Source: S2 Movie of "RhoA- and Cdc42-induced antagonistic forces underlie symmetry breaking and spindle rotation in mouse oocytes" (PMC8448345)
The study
The authors collect metaphase II-arrested oocytes from OF1 mice, inject them with cRNAs for fluorescent markers, trigger resumption of meiosis II with ethanol (parthenogenetic activation, no sperm), and film the division by confocal microscopy at 37°C to test what controls the position of the spindle and chromosomes.

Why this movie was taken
It is part of the basic description of the division in an oocyte without inhibitor treatment. Single panel, one oocyte. Green is eGFP-MAP4, which labels microtubules and so shows the spindle; yellow is H2B-mCherry, which labels DNA (chromosomes). Each frame is a maximum projection of 20 confocal planes (3.2 µm apart, 20× objective), taken every 2 min; 45 frames, with the printed clock running from 0 to 88 min. It is not stated exactly how long after activation the 0 min frame was taken. Scale bar 10 µm.

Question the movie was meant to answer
How do the spindle and the DNA change in shape and position within the oocyte over time after activation?

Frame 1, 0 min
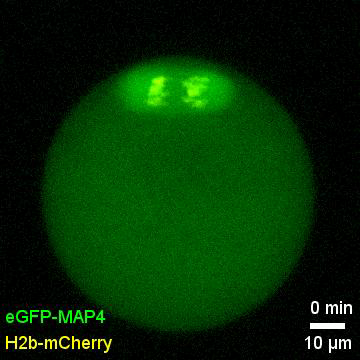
This mouse egg, nearly 80 µm across, carries its division machinery at one edge. In metaphase II, cytostatic factor (Emi2) normally blocks the anaphase-promoting complex (APC/C), keeping cyclin B and securin high and sister chromatids joined. Ethanol causes a calcium rise that lifts this block; separase then cuts the remaining cohesin and the sisters part. The spindle lacks centrioles and is held near an actin-rich cortex, which chromatin induces through Ran-GTP. The egg must discard one chromatid set in a small second polar body and keep the other, so a spindle lying along the cortex has to turn, or otherwise bring one set outward. The experiment asks how spindle and chromatids move to achieve this, and what positions them; with no sperm, all the DNA is maternal.

The oocyte has already left metaphase and is in anaphase II: H2B marks two separate, roughly parallel chromatid sets about 11 µm apart, with MAP4-labelled microtubules between them and extending poleward beyond each. The spindle still lies parallel to the surface, so both sets are about equally close to the cortex and neither is visibly destined for expulsion. The membrane shows no furrow or polar body bulge. Diffuse MAP4 in the cytoplasm is probably mostly unbound reporter.

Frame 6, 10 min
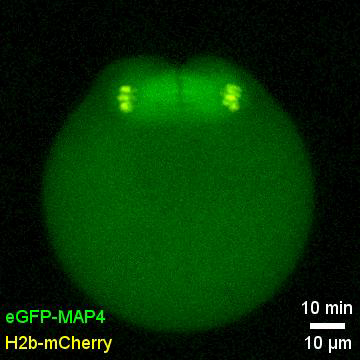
The oocyte drives its sister chromatids apart and starts cytokinesis before the spindle has turned. The H2B sets go from about 11 to 30 µm apart, fastest in the first minutes and then slowing, and become more compact. The MAP4-marked spindle lengthens only modestly while the microtubules beyond each set disappear, so much of this is probably poleward travel (anaphase A), with some anaphase B sliding.

MAP4 now concentrates between the sets, and from about 4 min a narrow dark line crosses the midzone. This is probably the antiparallel overlap, where bundling proteins such as PRC1 exclude MAP4. The nearby membrane dents directly over that line from about 6 min and deepens, consistent with central-spindle signalling through Ect2 and RhoA to actomyosin. The furrow is one-sided, as only this cortex lies close to the midzone.

The cortex bulges on both flanks of the furrow, and both sets remain similarly near the surface, so which one will be expelled is still undecided.

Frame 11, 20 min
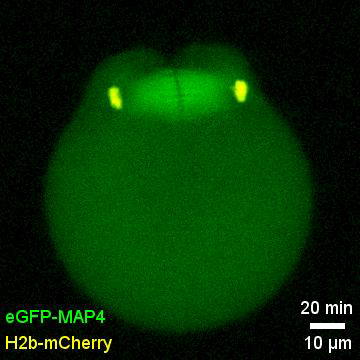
The oocyte keeps separating its chromatids while symmetry between the two sets may be starting to break. The H2B sets move from about 30 to 36 µm apart, much more slowly than at first, consistent with anaphase B sliding at the central overlap. Each set merges into a compact bar, suggesting late anaphase, but neither has visibly decondensed. MAP4 gathers around the midzone and thins toward the chromatids as the spindle tapers, probably because microtubules are being lost near the poles while bundled central ones persist.

The cortex rises 2-3 µm over both flanks while the furrow tip stays close to the midzone, so the cleft deepens mainly by bulging. Pressure from furrow contraction could drive this, along with cortical changes induced by chromatin through Ran-GTP and Cdc42.

From about 14 min the spindle and its overlap line tilt by a few degrees: one set shifts slightly outward beneath the taller bulge. This could be the first step of rotation, but it is too small to settle which set will be expelled.

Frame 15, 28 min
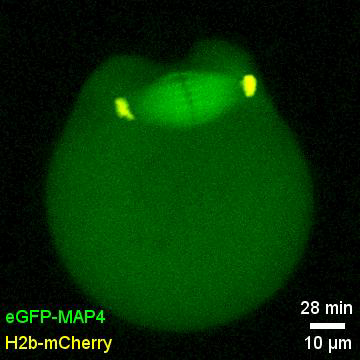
The oocyte breaks symmetry: its anaphase spindle now rotates clearly, confirming the slight tilt seen earlier. The line joining the H2B sets turns from about 3° to 10-11°, accelerating from about 22-24 min, while the sets stay about 36-37 µm apart, so separation has nearly stopped. The midzone line turns with the spindle, suggesting the microtubules connect the sets mechanically. Right under the furrow, from about 24-26 min, a thin MAP4 strand begins to arch away from the spindle and leaves a small MAP4-poor spot.

The spindle also shifts toward the favoured bulge. One set moves outward beneath it and is the likely polar body set; the other sinks about 3 µm inward and is probably the set to be retained. The cortex follows: the favoured bulge grows slightly and narrows, while the opposite one flattens and the cleft widens on that side.

Positive feedback probably amplifies this. In other activated mouse eggs, active Cdc42 first marks both protrusions over the chromatids and later only the one that becomes the polar body [PMC3690527], so the set nearer the membrane may sustain its cortex while the retreating set loses influence. Furrow contraction or cytoplasmic flow could supply torque, but neither force is visible here.

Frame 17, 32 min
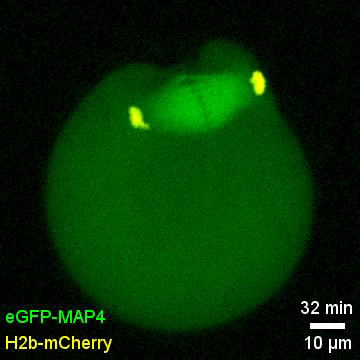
The oocyte keeps rotating its spindle, strengthening the bias set earlier. The line joining the H2B sets turns from about 10° to 14° and then 16°, while the sets stay about 37 µm apart, so the spindle is reorienting, not elongating. It also slides several micrometres toward the favoured bulge. The likely polar body set presses close under the membrane at that bulge's outer flank; the other sinks nearly 3 µm more.

The cortex over the sinking set drops by 2 µm near the cleft and about 4 µm on its far flank, while the favoured bulge keeps its height and narrows. This fits loss of chromatin's influence on the retreating side, though cytoplasm pushed from the collapsing bulge could also help.

The midzone line turns more than the chromatid axis, and the small MAP4-poor gap at its cortical end widens beneath the thin arched strand. Probably the furrow is holding or deforming that side of the central spindle, which could contribute torque.

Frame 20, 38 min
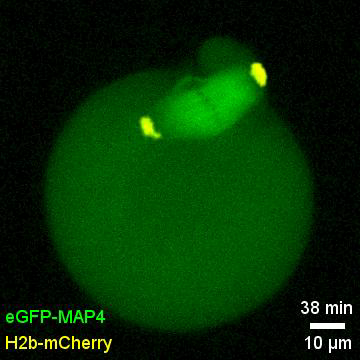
The oocyte rotates its spindle steadily and carries one chromatid set into the forming polar body. The line joining the H2B sets turns from about 16° to 26°, roughly 3° every 2 min, while their separation stays near 36 µm. The likely polar body set rises 2-3 µm; its sister sinks about 3 µm and moves sideways toward the furrow, so the linked sets pivot together.

The cortex over the sinking set has lost its bulge and rounded into the egg outline, further weakening its claim to expulsion. The favoured bulge rises slightly and takes in the outer end of the MAP4-marked spindle. Its outer base becomes more sharply indented below the H2B set, probably where the initially one-sided furrow is extending around the spindle.

At the furrow side, the MAP4-poor gap enlarges under its arched strand, perhaps peripheral microtubules peeling from the central spindle under load. This fits furrow-generated torque but does not prove it.

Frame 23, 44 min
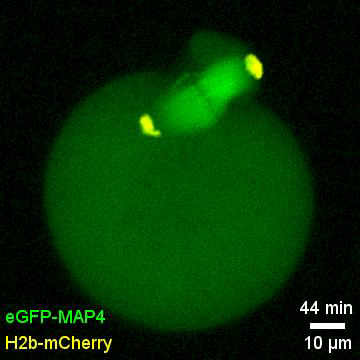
The oocyte shifts from mainly turning its spindle to pinching it, as the furrow closes in from a second side. The cortex below the expelled H2B set folds several micrometres inward between spindle and egg, so the once one-sided furrow now constricts from opposite sides, which fits a contractile ring closing around the central spindle. In other activated mouse eggs, too, a furrow that starts on one side becomes two-sided once the spindle has rotated [PMC3179692]. The spindle narrows at the midzone and in the adjoining outer half by about a fifth, and MAP4 brightens in that half, especially from 42 min, probably because the furrow packs its microtubules together. The inner half stays broader.

Rotation continues but slows to about 1° every 2 min, from 26° to 29°, with the sets still about 35 µm apart. The retained set has stopped sinking, while its sister moves another 2 µm or so outward with the growing polar body. Reorientation therefore now comes mostly from extrusion. The MAP4-poor gap no longer enlarges, so it offers no further support for furrow torque. Both H2B sets remain compact.

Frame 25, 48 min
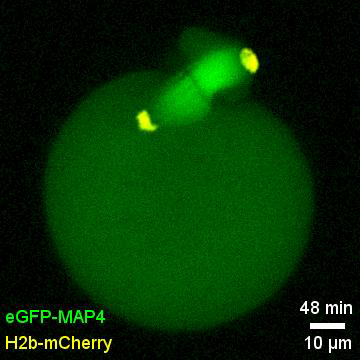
The oocyte has nearly stopped turning its chromatid axis and is now constricting its spindle while the polar body draws it outward. The line joining the H2B sets turns only about 1° (29° to 30°) and their separation stays near 35 µm, but both sets shift outward together: the expelled set by about 2 µm, the retained one by about 1.5 µm, slightly reversing its descent. This shared movement suggests the central spindle still links them.

The second-side furrow advances inward and pushes or trims that flank of the midzone, which moves at least twice as far as the chromatids, toward the original furrow. The midzone had lain slightly to the egg side of the line joining the sets; it now crosses to the other side, so the spindle starts to bow the opposite way. At the original furrow, the MAP4-poor gap and arched strand almost vanish. The ring is probably gathering loose peripheral microtubules into the main bundle, the expected route to a midbody. MAP4 brightens further in the outer half-spindle, consistent with compaction.

The expelled H2B set broadens only marginally and its sister stays compact and bent, so neither shows decondensation. Abscission is not visible.

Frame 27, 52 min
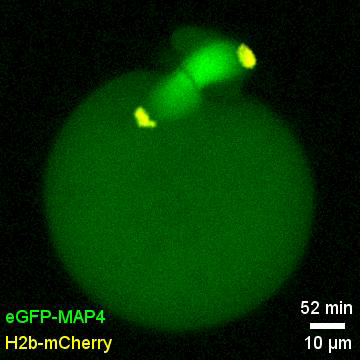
The oocyte tightens its cleavage ring around the central spindle and begins to bend the spindle there, although the chromatid axis itself hardly turns. The midzone travels 3-4 µm toward the original furrow while both H2B sets move only 1-1.5 µm, so the two halves now meet at an angle: the inner half turns several degrees to point more steeply into the egg, the outer half tips the other way, and together they open a kink of nearly 20°. Because these two turns cancel, the line joining the sets stays at 30-31° and their separation near 35 µm. The second-side furrow is probably still the more active one, pushing the bundle toward the side where ingression began.

The dark MAP4-poor midzone line shortens from about 9 to 7 µm. The inner half-spindle, which had stayed broader, now tapers toward the ring, but its MAP4 does not brighten measurably, unlike the outer half earlier, so some of its outlying microtubules may be lost rather than packed.

The polar body's chromatin-free lobe spreads a couple of micrometres over the original furrow. The expelled H2B set has not enlarged, so decondensation is not evident. Microtubules still cross the neck.

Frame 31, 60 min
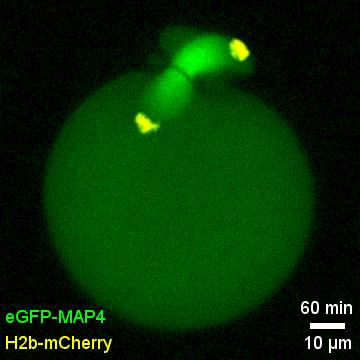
The oocyte keeps bending its spindle at the tightening cleavage ring, and this bending now turns the whole chromatid axis as well. The line joining the H2B sets goes steadily from about 31° to 38°, while the sets stay about 35 µm apart.

The two halves behave differently. The inner half-spindle swings by roughly 10-15° to point more directly into the egg, whereas the outer half barely changes direction. The ring is probably compressing the midzone into a hinge. The midzone and expelled set each move about 3 µm toward the original furrow, while the retained set sinks about 1.5 µm, reversing its recent outward drift.

The whole polar body shifts with the midzone, its cytoplasm emerges below the expelled set, and the second-side cleft opens. This fits continued uneven furrowing carrying the polar body sideways, perhaps helped by its rounding. Both MAP4-marked halves still meet at the narrow neck, so abscission remains undetected, and neither H2B set clearly decondenses.

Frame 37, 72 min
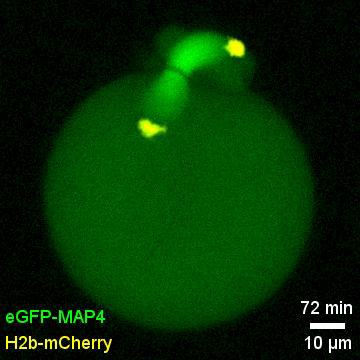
The oocyte keeps bending its spindle at the cleavage ring while the ring itself hardly tightens further. The inner half and the retained H2B set swing another 10° or so to point more steeply into the egg, whereas the outer half holds its direction. The axis joining the sets therefore turns from about 38° to 43°, slower than before, at nearly constant separation (about 34 µm). The retained set sinks 1-1.5 µm and its bar turns with the inner half, suggesting that microtubules still connect them.

The MAP4-poor midzone line tilts with the hinge but stays about 6 µm long. The packed central bundle may be resisting closure, as in a maturing midbody. The outer half-spindle slims. The middle of the inner half does not slim clearly but loses roughly 15% of its MAP4 signal above cytoplasm, more than the outer half does, so the egg-side microtubules are probably starting to depolymerise, though tilting in depth could contribute.

Polar body cytoplasm spreads about 4 µm below the expelled set, down toward the egg surface. Probably the polar body is rounding up and settling against the egg, which could help flex the neck. The expelled set becomes rounder but not larger, so decondensation remains undetected, as does abscission.

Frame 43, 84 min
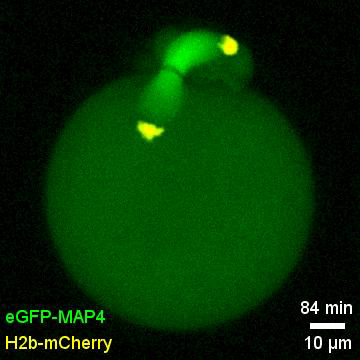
The oocyte has settled into a slow late phase, still flexing and slightly tightening the neck between egg and polar body. The axis joining the H2B sets turns from about 43° to 46° over 12 min, at an unchanged separation of about 34 µm, so anaphase elongation has stopped. The retained set sinks less than 1 µm. The midzone and expelled set drift 1-2 µm toward the original furrow, so this late turning comes mainly from the polar body shifting sideways.

The MAP4-poor midzone line shortens only slightly, and dense MAP4-marked bundles still flank it. Farther from the neck, the inner half-spindle keeps dimming, by a further 15% or so above cytoplasm, while the outer half hardly changes. The egg is probably dismantling its half of the spindle poleward of the midzone while stable antiparallel microtubules there resist closure and a midbody matures; in other cells this stage can long precede abscission, which is not visible here.

Polar body cytoplasm fills more of the space beneath its curved half-spindle, consistent with continued rounding against the egg. Both H2B sets stay compact and no pronucleus is forming, so mitotic-exit remodelling of chromatin lags behind the completed choice of which set to expel.

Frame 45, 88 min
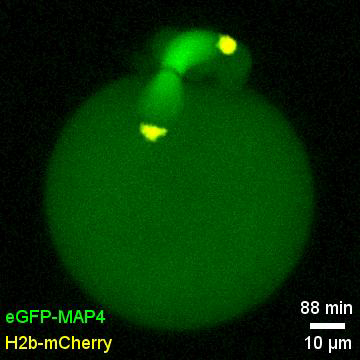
The oocyte ends the movie with cytokinesis far advanced but separation not shown, still flexing slowly at the neck. The axis joining the H2B sets turns from about 46° to 49°, at a separation of 33-34 µm. This time the retained set contributes most: it shifts about 1 µm sideways, beneath the neck, so the inner half-spindle points a few degrees more steeply into the egg. The expelled set moves about 0.7 µm, toward the original furrow.

The MAP4-poor midzone line stays between 5 and 6 µm, flanked by dense microtubules, consistent with a maturing midbody. The expelled H2B set rounds into a smooth ball without enlarging, whereas its sister remains an irregular bar; no pronucleus has formed.

Overall, an initially parallel spindle became asymmetric after its chromatids separated: rotation committed one set to the polar body, then bending at the furrow directed the other inward. Cortical asymmetry and furrow forces remain plausible drivers, but this unperturbed movie cannot separate them.

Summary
The egg must discard one chromatid set in a small polar body, yet its spindle starts parallel to the cortex. At 0 min the oocyte is already in anaphase II, with H2B-marked sets about 11 µm apart. They separate to about 30 µm by 10 min and 36 µm by 20 min, as MAP4-marked microtubules gather between them and a one-sided furrow forms over the midzone. The cortex bulges above both sets, so either could apparently still be expelled.

A slight tilt from about 14 min becomes clear rotation by 28 min. One bulge grows with its set while the other collapses. By 44 min the axis has turned about 29°, and a second-side furrow is constricting the spindle. From about 48 min the midzone becomes a hinge: the spindle bends there, and by 60 min the inner half is swinging into the egg while the polar body shifts sideways. By 88 min the axis lies near 49°, with microtubules still at the neck and abscission not seen. Chromatin-induced cortical polarity and furrow forces probably drive this turning, as proposed from earlier work on activated mouse eggs [PMC3179692].

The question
The movie answers the descriptive question clearly for one oocyte. The spindle goes from a broad body parallel to the cortex (0 min) to a tapered central spindle (28 min), then a constricted one (44 min) and finally a bent two-lobed bundle (60 and 88 min), whose egg-side half dims late. The DNA separates first and changes position afterward: one set enters the polar body, and its sister ends about 17 µm deep, compared with about 9 µm at 0 min. The sets condense into bars, and the expelled one becomes a ball. Angles and distances are projected, so tilt in depth is missed. Metaphase and the final cut lie outside the recording, and the cause of rotation is not tested here. In another movie of the study, an oocyte given the PLK1 inhibitor Bi-2536 separates its sets but keeps both bulges and a parallel axis, consistent with a need for central-spindle and furrow signalling.

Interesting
1. The egg raises two bulges before one collapses (28 to 38 min). The two cortical domains may compete, with the set nearer the membrane winning. The bulges are certain, competition is a guess. It fits other evidence: active Cdc42 marks both protrusions and then only the polar body [PMC3690527], and in the study's F-actin movie actin fades from the bulge over the sinking set while staying high over the other. Ablating one chromatid set before the tilt would test whether its bulge collapses and the other set is always expelled.

2. The spindle bends at the ring after rigid rotation slows (48 to 88 min), fastest at first and while the chromatid axis hardly turns. Uneven furrowing or polar body rounding could flex it. The bending is clear, its cause uncertain. Local inhibition of myosin or laser cutting of midzone microtubules at about 46 min could separate these.

3. The sister sets end differently: a smooth ball in the polar body, an irregular bar in the egg. The small compartment may alter chromatin remodelling, or microtubules may still pull on the retained set. Confidence is moderate, as viewing angle could contribute. Three-dimensional imaging at higher resolution through pronuclear formation, with a nuclear-envelope marker and late microtubule depolymerisation, would test this.

